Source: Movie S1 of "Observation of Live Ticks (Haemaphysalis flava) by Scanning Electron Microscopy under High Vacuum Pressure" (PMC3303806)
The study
The authors put wild-caught, unfixed, uncoated H. flava adults and nymphs into a scanning electron microscope (SEM, Hitachi S3400N) and examine how they fare under high vacuum and electron beam exposure.

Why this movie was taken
It documents the procedure on a tick that was alive at the start. Ordinary camera footage shows handling before and after SEM; the SEM part was recorded from the microscope's monitor in TV (live scanning) mode. The dorsal side is stuck with tweezers to conductive tape on a sample stub. There is no fixation, metal coating or fluorescent marker: SEM grey levels show surface form, not a label. Study conditions were 1.5×10⁻³ Pa and 2–5 kV; observations typically lasted 30 min. Whether this animal is an adult or a nymph, its exact time in vacuum, the scale and the playback speed are not stated for the movie. The sections are edited together, so playing time is not continuous real time.

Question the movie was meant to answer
What, if anything, do the tick's body and legs do under vacuum and the electron beam, and what is its condition afterwards?

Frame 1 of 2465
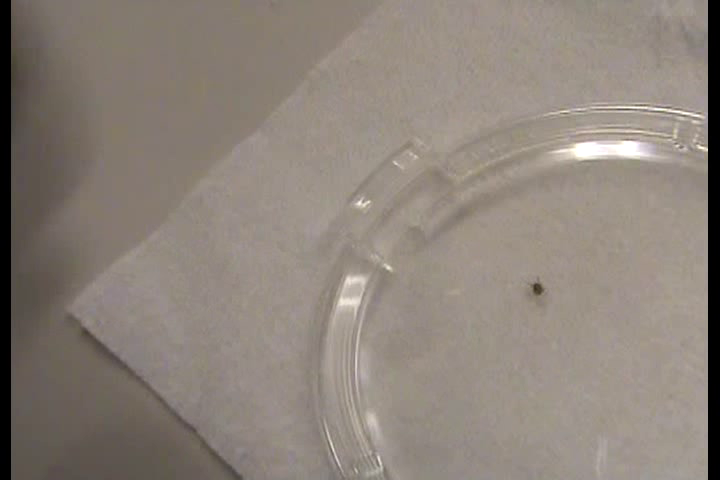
The system is a whole living hard tick: a compact body with mouthparts at the front, walking legs moved by muscles, and haemolymph filling the body cavity. In ticks generally, muscles flex the leg joints, and haemolymph pressure helps extend those joints that lack extensor muscles, so leg posture depends on both nerve-driven contraction and retained body fluid. A waxy cuticle slows water loss, and a pair of spiracles behind the last legs, which can be closed, opens into the tracheae that carry oxygen to the tissues. Unfed ticks have a low metabolic rate and survive long dry fasts.

The experiment pushes these defences far beyond nature. High vacuum removes oxygen and pulls water outward, while the beam adds charge and radiation damage to an uncoated body. Leg movement there would show that nerve and muscle still work and that the tissues have kept enough water.

For now the tick is unmounted, in ordinary air inside an open dish. Fine legs project around its dark body rather than being folded beneath it, which fits an active or alert animal. One frame cannot show walking, however; that it is alive comes from the study record. Sex, stage and feeding state cannot be judged at this size.

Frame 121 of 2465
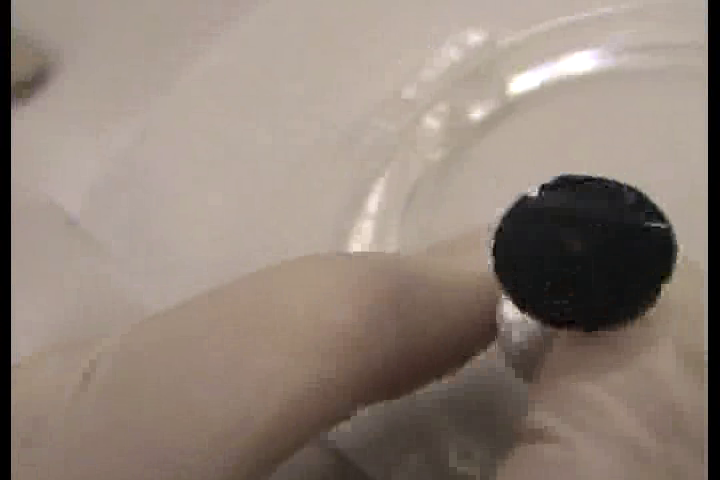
The tick has very probably been moved from free standing to restraint. It did not walk before the gloved hand covered it: it kept its place in the dish and its legs stayed spread, so it was alert or still rather than running. After the transfer the dish is empty, and when light glances off the tape of the black-topped stub the body shows as a compact dark silhouette near its centre, with fine projections on both sides that are probably legs held out from the body. The hand hides the transfer, so neither the tweezers' grip nor any struggle can be judged.

By the study's method, the back is stuck down and the belly faces up. This removes the footing needed for walking but should leave the leg joints free to flex and extend, so later leg movement can still report on nerve and muscle. In hard ticks, the spiracles lie low on the flanks behind the last legs, so this posture probably leaves them uncovered. The conductive tape also gives beam charge a path away from the uncoated body.

The tick is still in ordinary air, so vacuum stress has not begun. Individual legs are too small here to show whether they move.

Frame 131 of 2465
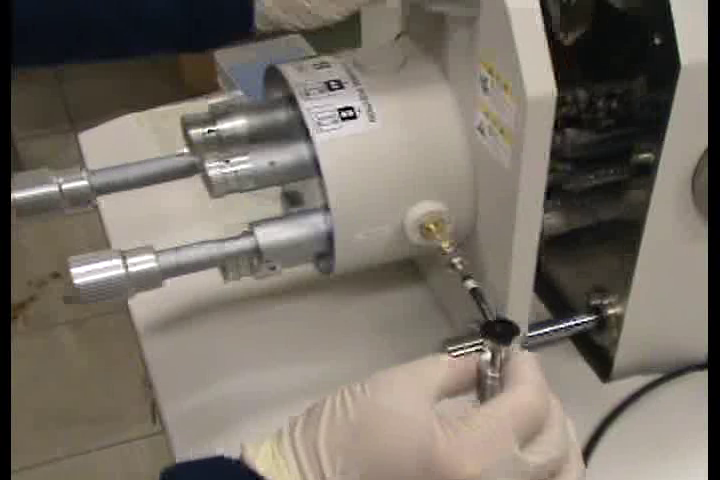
The tick is probably still respiring normally, as it remains in room air: its stub is held in a gloved hand beside the microscope's opened chamber, so pumping cannot have begun. Before the cut to this scene, the faint spot taken to be its body stayed in place on the tape as the stub shifted, which supports the earlier reading that the animal is stuck down. At this distance the tick itself cannot be made out, so leg movement or stillness cannot be judged.

This is effectively the baseline before vacuum. Its tissues should still have oxygen and close to their normal water content, apart from any handling stress. Once air is pumped out, the tick will probably have to live on oxygen left in its tracheae and tissues, and then on anaerobic metabolism. Closed spiracles could slow the loss of gas and vapour but could not renew the oxygen. The edit hides how long the transfer took.

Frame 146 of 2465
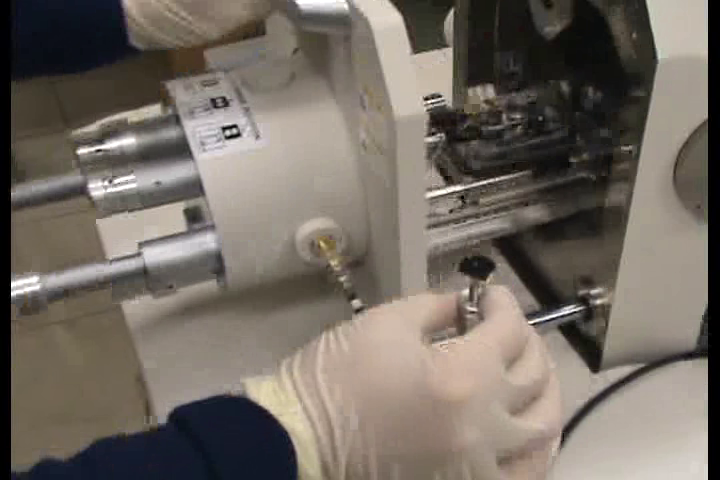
The tick shows no readable change. It is still in room air on the hand-held stub while the microscope's stage is drawn further out of the chamber, so oxygen deprivation and vacuum drying have not begun. Its body and legs cannot be resolved on the dark tape, and the stub's movement comes from the hand, so it says nothing about the animal's own activity.

The tick's baseline is probably not a resting one. Ticks in general sense warmth, vibration and carbon dioxide, partly through Haller's organ on the first pair of legs, and a nearby hand or breath can rouse them. If this animal is struggling against the tape, its muscles would be using more oxygen than at rest just before the supply is cut off, but that is a guess.

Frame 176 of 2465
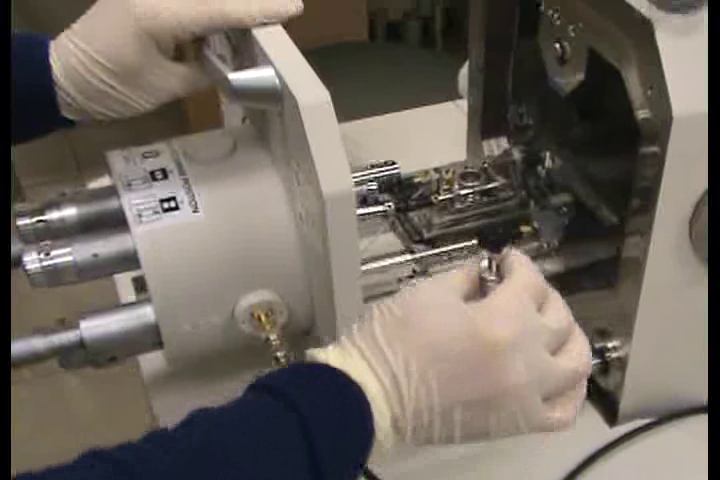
The tick shows no readable change and is still in room air, so its oxygen supply and water balance have not yet been challenged. The stage is now drawn well out of the open chamber and the hand is bringing the upright stub toward it, but the stub is not yet seated. The animal cannot be made out on the dark tape, so neither leg movement nor stillness can be claimed.

The state of its breathing system at this point may matter later. Several unfed ticks studied elsewhere exchange gas in bursts, keeping the spiracles mostly shut and opening them briefly, which saves water. If this tick does the same, it could enter pump-down with its spiracles already closed and some gas held in the tracheae. Handling or struggling would probably raise its oxygen demand and make it open them more often, leaving it more exposed to early vapour loss. The movie cannot yet tell these apart.

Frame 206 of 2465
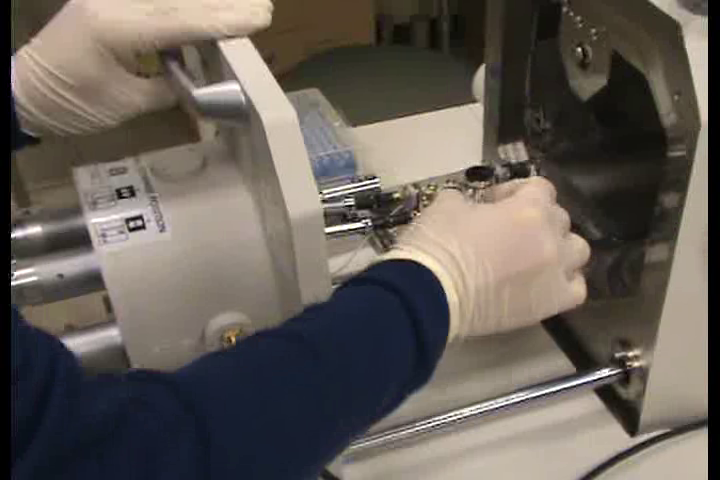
The tick shows no readable change and is still in room air: the hand has raised the dark-topped stub to the level of the stage and appears to be setting it there, with the chamber wide open. The fingers still hold the stub, so it cannot be called seated, and the animal is not resolved on the tape.

What the body faces next is a steep pressure drop as well as lost oxygen. At room temperature water has a vapour pressure of roughly 2–3 kPa, about a million times the study's 1.5×10⁻³ Pa, so exposed body fluid would boil. The tick's haemolymph can stay liquid only if the cuticle and closed spiracles hold some pressure inside. Gas in the tracheae will also tend to expand and escape during pump-down. Later swelling, shrinkage or leg movement would help show how well that seal held.

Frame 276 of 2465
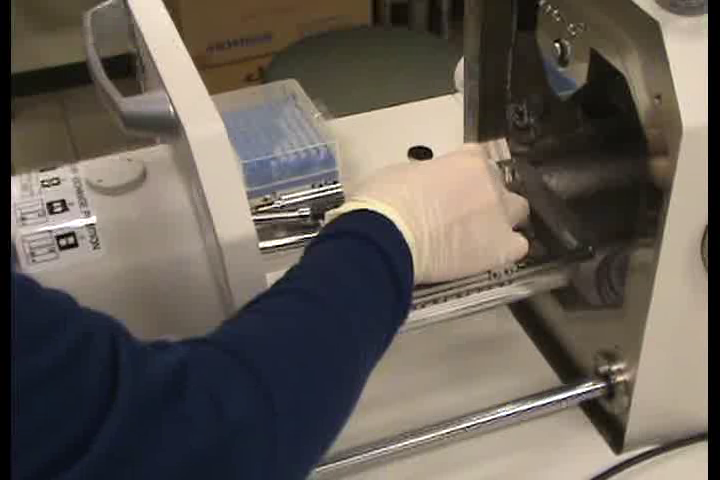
The tick shows no readable change. It is still in room air with the chamber wide open, so its tissues have not yet lost their oxygen supply or met vacuum drying. The dark stub top stays upright above the gloved hand, but the fingers hide its base, so final seating on the stage cannot be confirmed. The animal is not resolved on the tape.

What the tick does with its legs before pump-down will matter for reading the SEM images. In many arthropods, losing foot contact while lying on the back sets off searching or righting movements of the legs, whereas disturbance can instead make some ticks fold their legs and keep still. This animal could be doing either. Leg movement later in vacuum could therefore be ordinary righting effort continuing, rather than a response to vacuum or beam, and stillness alone would not show death.

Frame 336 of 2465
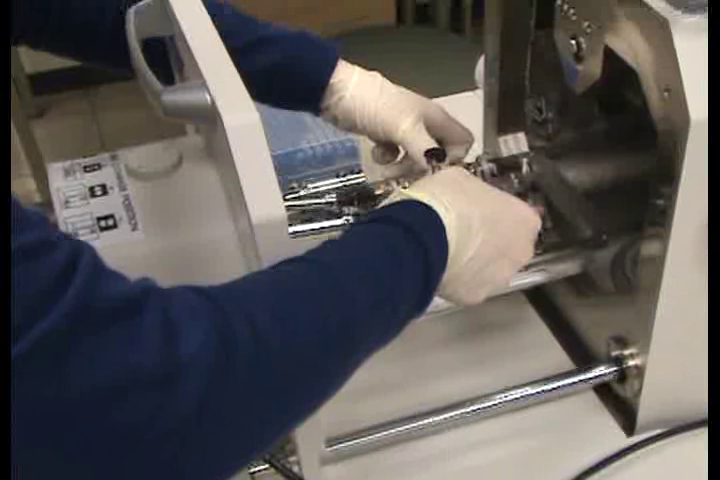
The tick shows no readable change and is still in room air beside the open chamber, so neither low pressure nor the beam has reached it. A second gloved hand has come in to steady the stub top while the first works lower down, probably fixing the holder to the stage. The animal is not resolved on the dark tape, so its legs cannot be read. Any jolts from this handling could keep it aroused, but that is a guess.

Once imaging starts, the beam and the vacuum will probably stress different tissues. At 2–5 kV, electrons penetrate organic material to less than about a micrometre, whereas hard-tick cuticle is generally many micrometres thick. Direct damage should therefore fall mainly on the outer cuticle and the sensory hairs, sparing the leg muscles and central nervous system. Lost oxygen and water would instead affect the whole body, though charging or damage at the hairs might still provoke leg movements.

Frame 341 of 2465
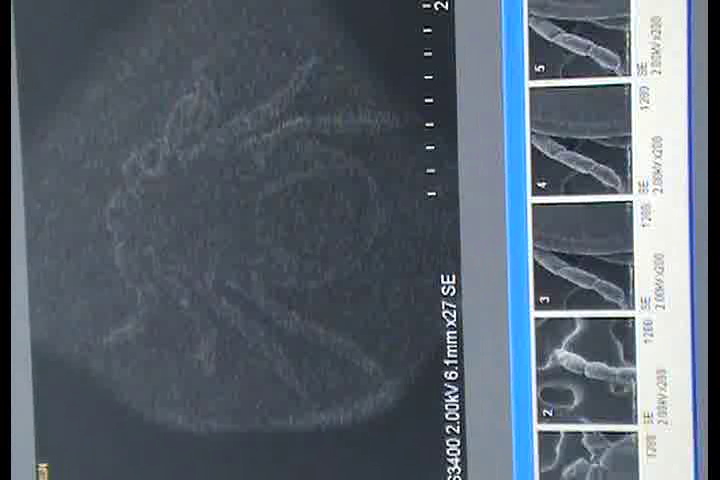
The tick is now under high vacuum with the beam on it, so oxygen loss, drying and charging have all begun. The movie cuts straight to the live monitor (2.00 kV, ×27), which hides pump-down and how long the animal has been exposed.

Its body survives as a faint rounded outline with no obvious bursting or collapse, suggesting that the cuticle has held in enough fluid to keep its overall shape, though finer wrinkling would be lost in the noise. Read against the monitor's own scale marks, the body with its mouthparts is a little over 2 mm long and about 1.2 mm wide. That is a compact, unengorged animal, probably an adult rather than a nymph, though no sexual feature can be made out.

Slender legs project on both sides instead of being tightly folded, four of them distinct on one flank, which fits the expected belly-up mounting. That posture could reflect active muscle and retained haemolymph pressure, but a limp or dead tick could also hold it.

Movement cannot yet be judged. The saved ×200 thumbnails show jointed legs, three of them in almost the same pose, but they may come from other sessions or animals and do not show this tick lying still.

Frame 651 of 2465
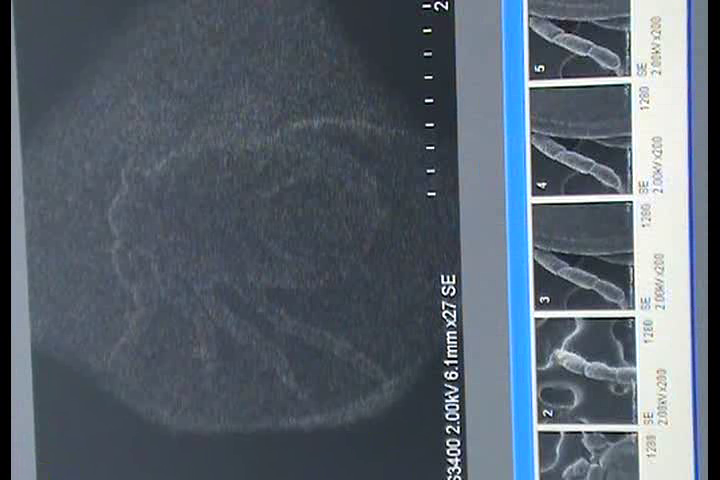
The tick is moving its legs under high vacuum and the beam, so at least some motor neurons and leg muscles still work. That flank is fairly quiet at first, then becomes active. Its looped second leg opens out or leaves view, the leg behind it straightens outward and then folds, and another loop rises beside the probable head end before fading. The hindmost leg on this flank gives the clearest cycle: it draws its tip up into a bright hook, holds it, then straightens again. On the opposite flank, the front leg swings from pointing forward to pointing sideways while the others mostly keep their fan. The body outline and stub edge stay nearly fixed. Charging or drift should displace neighbouring structures together, and drying should pull a limb slowly one way, so neither readily explains these changing, reversing poses. This argues against the limp or dead posture I left open earlier.

The joints both bend and extend, so the legs probably retain enough water and haemolymph pressure, with energy coming from stored oxygen or anaerobic metabolism. Righting effort, struggling or irritation by the beam could drive this. By the end, several legs on the first flank are unreadable; folding, fast motion or noise could hide them, so this is not evidence of paralysis.

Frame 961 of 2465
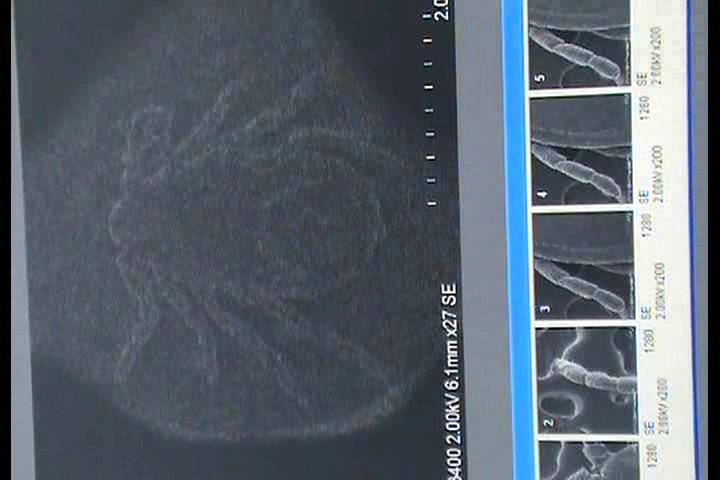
The tick is still driving its legs under vacuum, now through a fold and a re-extension on the flank that had become unreadable. A leg there first projects outward near the head end, then the limbs gather into a bright, crowded cluster and fold inward over the exposed face of the body. Finally several spread outward again, with the front one curled into a loop. Their return supports folding, motion or noise over paralysis as the reason they had vanished. Legs normally flex toward the belly, so folding across the visible face also fits belly-up mounting.

The opposite flank joins in. Its hindmost leg draws its tip back from the stub edge, bends sharply near the end while the first flank is folded, and then reaches out to the edge again. The three legs ahead of it mostly keep their fan, with smaller shifts. That side is therefore quieter but not immobile or wholly caught on the tape, and the overlap in timing hints at one bout involving both sides.

Reversals like these are hard to get from drying, which should pull limbs one way. Flexor muscles probably draw the legs in, and extensor muscles or haemolymph pressure reopen the joints, so the legs are probably still hydrated enough to work.

The body outline shows no obvious collapse. The movements fit struggling or righting, but beam irritation cannot be excluded.

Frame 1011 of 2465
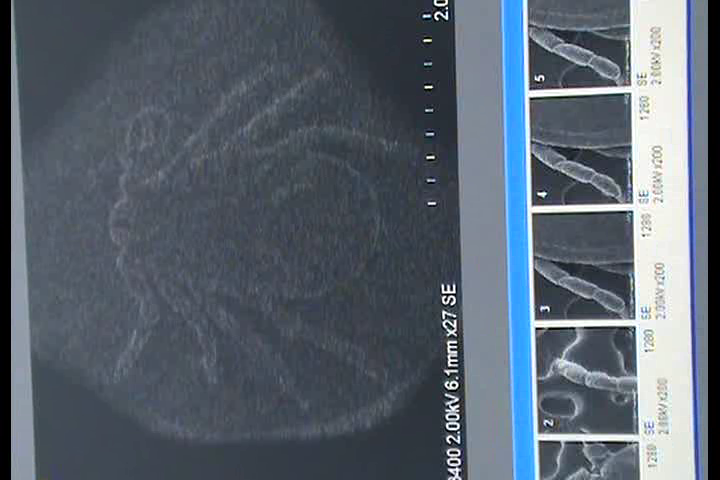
The tick is winding down its leg sweep and settling into a spread pose. On the flank that had just re-extended, the third leg loses its bend early in the interval, while the second keeps easing straighter and backward until nearly the end. The last few views show the two as nearly straight, separated limbs that scarcely move. The front leg keeps its loop throughout, and the opposite legs largely keep their fan. Smaller twitches would be lost in the noise.

This finishes the re-extension rather than marking a sudden stop, so the joints are still opening after the earlier fold. The slowing fits bouts of struggling separated by rest, and it need not mean failing muscle. Fatigue, falling oxygen or legs snagged on the tape could also slow the legs, and the quiet stretch here is too short to tell them apart; renewed movement would help. The curled leg might be held by steady flexor contraction or simply be resting in that position, while the straighter legs show no general curling inward of the kind that lost haemolymph pressure can cause in arachnids. The rear body margin stays smoothly rounded, so there is still no sign of gross collapse.

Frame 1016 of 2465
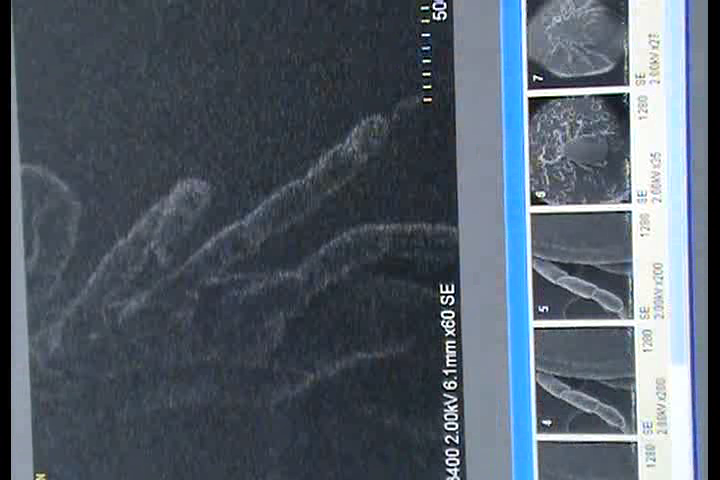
The tick keeps its legs spread, now seen closer on the flank that had been slowing: a curled front leg, a shorter limb behind it, a long outstretched limb, and a bent leg further back along the body edge. The movie has cut from ×27 to ×60, so the larger size reflects magnification, not movement. The pose is similar but not identical. The shorter limb is doubled back on itself near its tip, whereas it looked nearly straight before the cut, so it probably folded during the unseen gap. The list of saved stills now includes a ×27 view of apparently this mounted tick, so the gap probably included further imaging under vacuum.

The long leg keeps a full, segmented outline without obvious shrivelling, and a slender end piece, probably the foot with its claws, reaches beyond its blunt last segment. That fits limited water loss, but it is weak evidence, because leg cuticle is stiff enough to hide some drying of the muscle inside. Outstretched and folded neighbours side by side are also hard to explain by a general loss of haemolymph pressure, which should curl all the legs. This view should make smaller leg movements easier to detect; if they resume, rest will be a better explanation for the slowing than muscle failure.

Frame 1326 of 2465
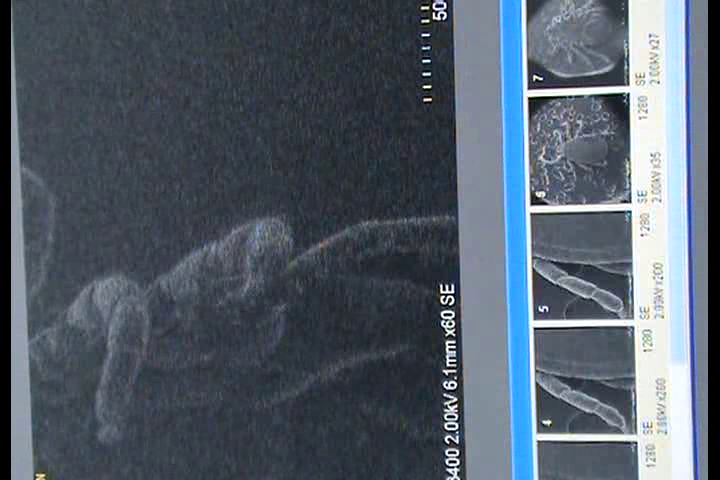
The tick resumes active leg flexion under vacuum, so rest now explains its earlier slowing better than muscle failure. For roughly the first 220 frames, two neighbouring walking legs nearly hold their pose, the long one only arching its outer segments slowly outward. Then both change together within about 60 frames: the long, straight one leaves its outstretched position, and soon both are sharply bent, the doubled-back one with its outer segments folded inward over the body and the other hooked at a joint. The bent leg behind and the body edge barely move at this unchanged magnification, ruling out drift of the whole view.

Flexor muscles probably draw these joints closed. Falling haemolymph pressure could also curl legs, but the abruptness after a long hold, and its restriction to two legs, favour nerve-driven contraction. It may be another righting attempt; the closer view concentrates the beam, so irritation remains possible. Re-extension would show that the joints can still reopen.

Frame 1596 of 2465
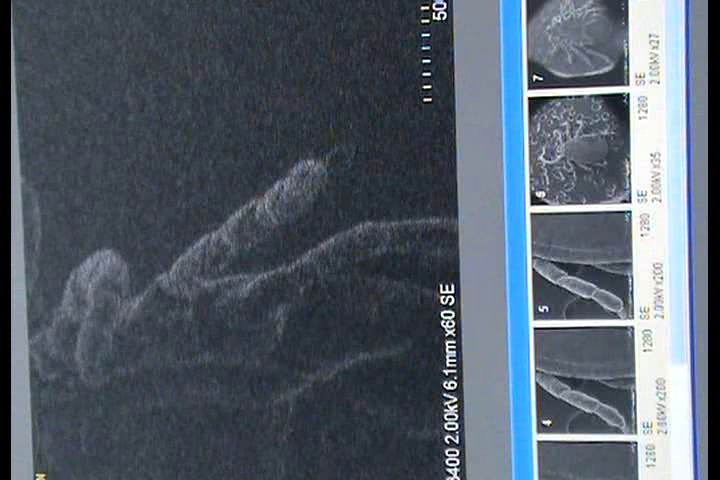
The tick is repositioning both flexed legs, but in different ways. The leg that was hooked at a joint loses its visible hook during a fairly quiet first 100 frames. It then swings away from the body margin over roughly 70 frames and stops, ending straighter and uncovering the edge behind it. A slender end piece, probably the foot with its claws, now shows beyond its blunt end. Its neighbour stays sharply bent, and its folded outer part draws back and looks shorter, through tighter folding or tilting toward the viewer. The body edge stays put.

The opening leg probably combines relaxing flexors with extension by muscle or haemolymph pressure, and a change at its base would explain the swing. With the foot in view again, its outer joints have probably reopened too, although the leg still looks shorter than when outstretched and may point partly toward the viewer. Opposing changes in neighbouring legs argue against general drying or pressure loss, which should curl both.

This one-way swing is slower than the earlier flexion and so is weaker evidence of nerve control: electrostatic repulsion of a charged, uncoated leg could contribute. Its start after a hold and its stop at unchanged magnification fit muscle, but charge can also shift in steps. A reversal would favour muscle more strongly.

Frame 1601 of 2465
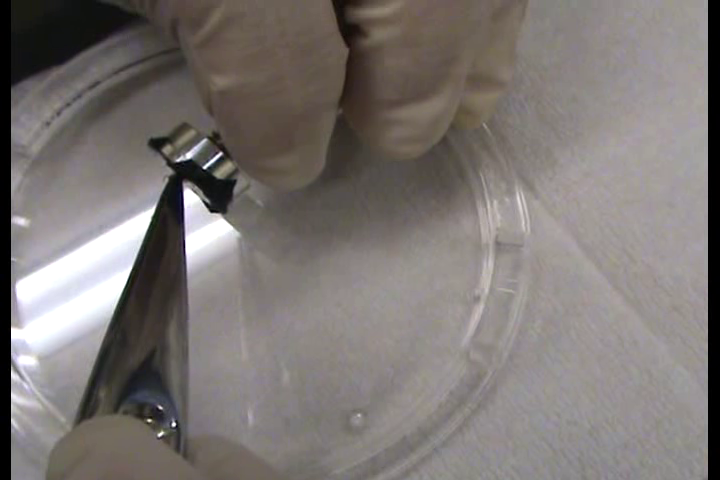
The tick is apparently back in room air: the movie cuts from the live SEM view to the stub held over a clear dish, with tweezers at its black tape, probably to free the animal. Vacuum and beam stress have therefore ended. The edit hides venting and the total exposure time, and it also leaves unsettled whether the last leg swing came from muscle or charging.

If the spiracles can open, air should refill the tracheae and let the tissues resume aerobic metabolism and clear any anaerobic products. Oxygen can return quickly, but lost water cannot. Ticks in general can absorb vapour from humid air, but only over hours to days, so any early recovery would have to rely on the water the body kept.

The tick is not resolved against the tape, so survival cannot be judged yet. Coordinated walking once released would show more than leg twitches, because it needs nerve, muscle and joints to work together without the beam.

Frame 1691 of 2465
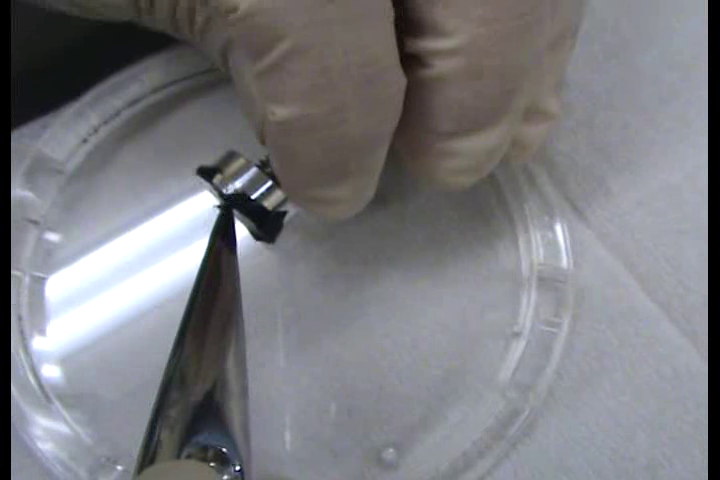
The tick is in room air and very probably still stuck by its back, while the tweezers work at the spot where it lies. A small brownish lump with fine, curved projections comes into view between the tweezer tips and the tape soon after the scene opens and stays there. Its colour and its thin, bent fringe make it much more likely to be the animal's flank and legs than lifted tape. The legs stick out past the metal rather than being clenched flat against the body. Their outline changes between views, but the stub, tweezers and glare shift too, so neither leg movement nor release can be claimed.

Removal is a stress of its own. Peeling the adhesive off the back could strip some of the surface wax that limits water loss, and a hard pull or pinch could injure a leg. If the tick later walks poorly, handling damage would therefore compete with vacuum or beam injury as the cause. Meanwhile, if its spiracles are opening, its tissues are probably already regaining oxygen, even before it is freed.

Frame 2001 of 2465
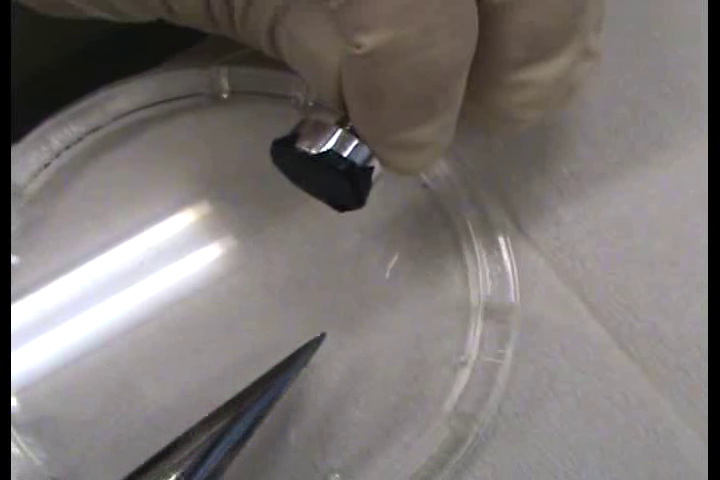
The tick has very probably been pulled off the tape and is being carried away on the tweezers, which ends its restraint. Its leg-like fringe stays beside the tips while they work at the tape, and at times a brown body shows between metal and tape. When the tweezers pull away and their arms begin to part, a dark lump of about the same size, with a ragged, leg-like edge, sits on the end of one arm, and the tape face, later turned into view, shows no obvious body. The lump stays on that arm as the tweezers turn, until the other arm passes in front of it near the end.

Once the arms part, the animal is no longer squeezed, yet it stays on the bare metal. It could be gripping with its claws and foot pads, and contact with a surface would replace the lack of footing that may have driven righting efforts. Glue left on its back could hold a dead tick just as well. Its leg muscles must also support and propel the body, a harder test than flexing while stuck down. No walking or definite leg movement is visible yet, so recovery and peeling injury remain unjudged.

